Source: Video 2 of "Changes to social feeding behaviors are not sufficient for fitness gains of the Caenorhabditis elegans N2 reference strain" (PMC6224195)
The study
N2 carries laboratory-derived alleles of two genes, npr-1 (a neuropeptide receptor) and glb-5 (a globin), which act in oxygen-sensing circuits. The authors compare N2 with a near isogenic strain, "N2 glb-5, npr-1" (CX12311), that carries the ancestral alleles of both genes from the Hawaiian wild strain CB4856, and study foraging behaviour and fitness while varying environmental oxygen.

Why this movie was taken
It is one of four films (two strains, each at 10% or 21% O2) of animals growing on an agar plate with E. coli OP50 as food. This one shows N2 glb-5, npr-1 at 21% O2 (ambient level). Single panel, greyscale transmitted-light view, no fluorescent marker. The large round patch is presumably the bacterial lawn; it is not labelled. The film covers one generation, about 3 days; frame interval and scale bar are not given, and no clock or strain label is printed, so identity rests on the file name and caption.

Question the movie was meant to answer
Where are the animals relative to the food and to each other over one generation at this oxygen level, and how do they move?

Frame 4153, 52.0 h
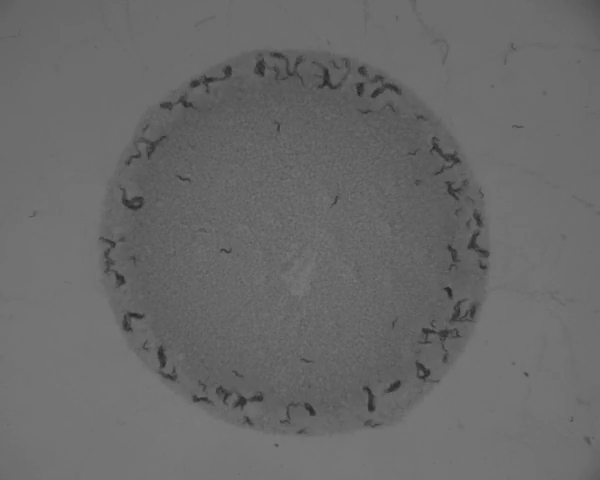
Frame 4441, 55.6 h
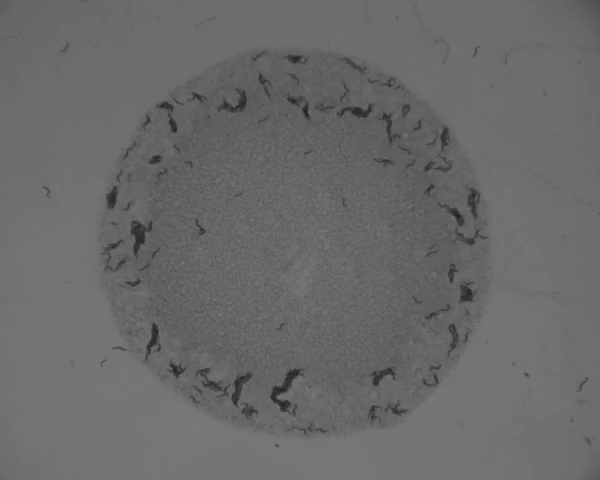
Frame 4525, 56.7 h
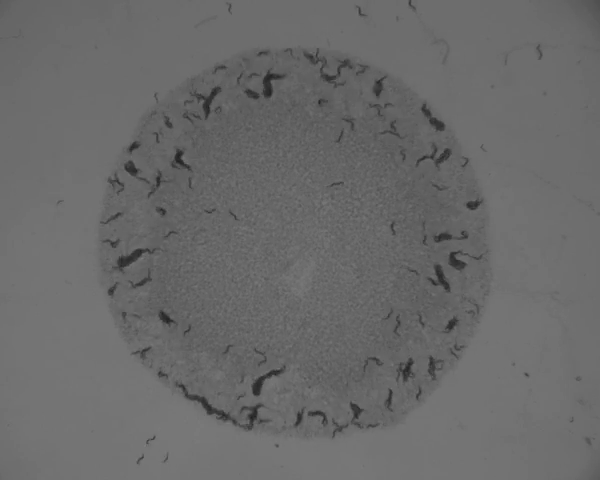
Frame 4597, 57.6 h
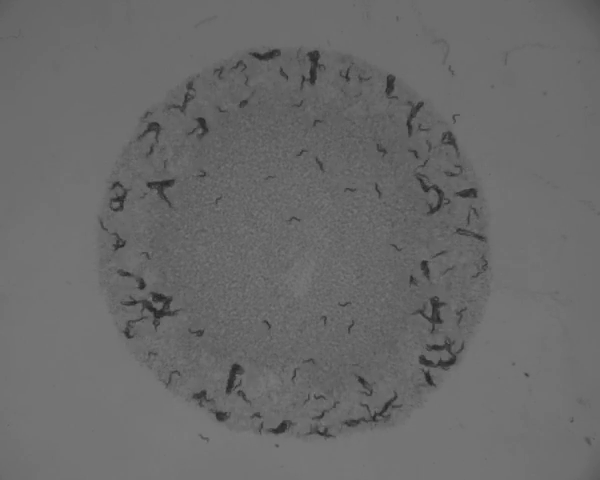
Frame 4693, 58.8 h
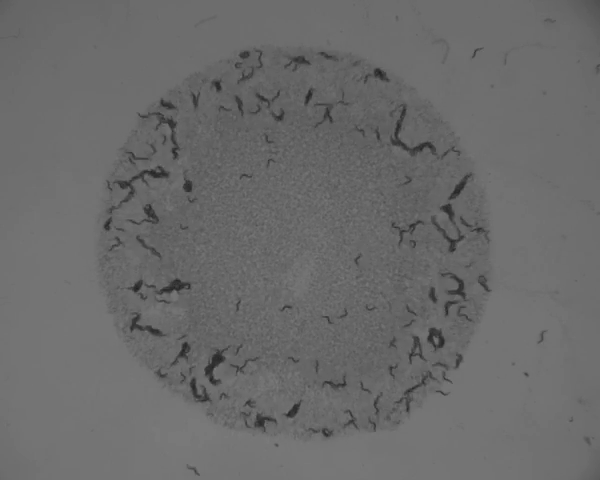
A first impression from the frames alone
The border is grazed first but left unfinished, while the centre is later cleared almost to bare agar. The progeny strip the rim to roughly a third of its starting density by about 60 h (note estimate), then stop, although hundreds of animals stay nearby. They go on to clear the core almost completely by 70.5 h, so the lawn's density profile is inverted at the end. This resembles a give-up threshold at the border that did not apply at the centre. Inference: with a thicker edge still available, worms leave thinned food before finishing it, perhaps because it respires less and O2 there returns toward 21%. Once no thicker food remains, they graze the rest down. Regrowth, eggs or bacteria carried by worms could also keep the rim dark.

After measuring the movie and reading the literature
Worms graze inward but stall on the rim
In one film, border-loving worms thin a bacterial patch from its thick edge inward, and in the last eight hours they nearly empty the middle while a thin layer at the old edge stops shrinking although many worms are still on it.

What the residue on the rim is, and why it persists, cannot be decided from this film; it is also the only film of its condition.

Worms with ancestral npr-1 and glb-5 gather at the raised edge of a lawn, where published work finds less oxygen. Filtering out the worms shows what that does to the food. The outer edge falls from about 0.4 to 0.125 opacity by frame 4516 while the centre is almost unchanged. The rim becomes thinner than the ring inside it in 12 of 12 sectors (50.7 h). The thickest food recedes from 22 to 107 px depth between 47.7 and 62 h, and the inner margin of the worm band advances with it. The band widens rather than moves: coverage stays highest at the rim until about 60 h. Then the centre is emptied, and by the end the rim is the thicker part in 12 of 12 sectors. By median opacity all zones end at similar fractions because specks litter the centre; between them it is bare.

Controls narrow the finding. Sustained inversion appears in 0 of 2 films with stable light; Video 3 dips late, at opacities too faint and exposure too uneven to interpret. The outermost pixels thin first in Videos 1 and 4 too, and both end with a dark rim in 12 of 12 sectors. A dark final rim is therefore ordinary; the order of eating and the stall are not.

The stall is measurable. At 57-63 h the rim and the 35-60 px ring have equal opacity, yet the rim loses about four times less per worm coverage, at all three thresholds. In Videos 1 and 4 the rim is cleared at least as fast. Later, rim loss is about zero while worms still cover 10-12% of it. They have not abandoned the rim, and do not promptly return in strength when it becomes the thickest food near 64 h, so the simple 'give up, then clean up' rule is only partly supported. After 66 h rim loss no longer depends on worm coverage, which suits residue they cannot eat, though inner rings lose that link at the end too; positive intercepts in two earlier windows hint at regrowth but also occur inside.

The source paper plots bordering at single time points and total intake, not where the lawn is eaten. Depletion-driven sweeping by npr-1 clusters is published, as are an edge band that becomes a swarm and the idea of local depletion at the edge. What remains new is a concentric inward front and an unexplained stalled rim, in one film.

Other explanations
1. Give-up threshold, then clean-up (first reader). For: the band extends inward while about a third of the rim remains, and rim loss per worm is 4-fold low at matched opacity. Against: worms do not vacate the rim; a dark final rim also occurs in Videos 1 and 4, which meets part of the reader's own refutation test; the promised clean-up of the rim never comes within the film. About 0.3 for the residue.

2. Regrowth or worm-carried bacteria at the edge. For: extrapolating rim sectors to zero worms gives gain at 58-60 h (+0.0085+-0.0024 per h) and 64-66 h (+0.0064+-0.0024). Against: the other seven main-film rim windows are within 2 SE of zero; inner rings show similar positive intercepts; re-darkening is not reliable. About 0.3.

3. Inedible residue, eggs, larvae, churned agar. For: after 66 h rim loss no longer depends on worm coverage (slopes -0.025, +0.006, -0.010; p 0.13, 0.77, 0.73); fraction left falls with depth (0.25, 0.17, 0.13, 0.10). Against: in the last window inner rings also lose the dependence (p 0.85, 0.52); the rim haze looks like smooth bacteria; Video 4's rim goes on to 0.043; the fraction left does not fall with depth in Videos 1 and 4. About 0.4.

4. Optical or worm-masking artefact. Against: outside ring within 0.007 of zero; 12/12 sectors; three thresholds agree; same method finds no inversion in Videos 1 and 4. Clumped worms hide each other, which would make true rim loss per worm even lower. Below 0.03.

5. Thicker start with equal grazing. Enough for the final rim in Videos 1 and 4; not for Video 2's inversion.

6. Crowding by growing worms instead of O2 seeking for the inward spread: open, about 0.2.

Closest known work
Nearest: PMC6522220 (Ding 2019, opened by passages). npr-1 clusters sweep the lawn as food is locally depleted and seldom cross eaten ground; N2 do not. Same: depletion-driven collective grazing in npr-1 but not N2. Different: 40 adults, 7 h, thin lawns made to avoid a thick edge; clusters disperse on complete depletion. Left as new: a concentric inward front on a thick-edged lawn over a generation, and a rim that stalls while the centre is emptied.

PMC7202895 (Demir 2020, opened by passages): a band at the lawn edge becomes a swarm that finishes the lawn, with more GFP bacteria in front than behind. Different: thousands of mainly N2 worms, no stalled rim.

PMC3937155 (Andersen 2014, opened by passages): proposes, without imaging it, that edge aggregates deplete food locally.

PMC6224195 (source, opened): bordering only.

PMC10425387 and PMC12422737: search hits, not opened. Ten searches found no report of the stalled rim; they cover open papers by title and abstract only.

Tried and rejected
My first wording, a 'moving ring' that follows the thick edge, was dropped: the coverage peak stays on the rim to about 60 h and only the inner margin advances. 'Seven times lower' clearing, which pooled different times, was replaced by the time-matched 4-fold value. 'Controls thin all depths together' was narrowed: in Videos 1 and 4 the outermost 0-10 px also thins first, but the zones inside it fall nearly together and there is no sustained inversion; their opacity peak shifts only to about 27 px before the end, and in Video 4 jumps to 2.5 px when nearly flat. 'Densest at the centre at rho -0.90' holds at 68.2 h only; it was 0.01 at 66.0, -0.66 at 69.7 and -0.28 at 71.2 h. Late rim re-darkening (0.103 to 0.117) was dropped: mixed sector signs, rising worm coverage. Equal median fractions were kept as a caution. Sector regression did not separate regrowth from residue. Video 1 before its plate shift was excluded. Hours assume 72 h per film.

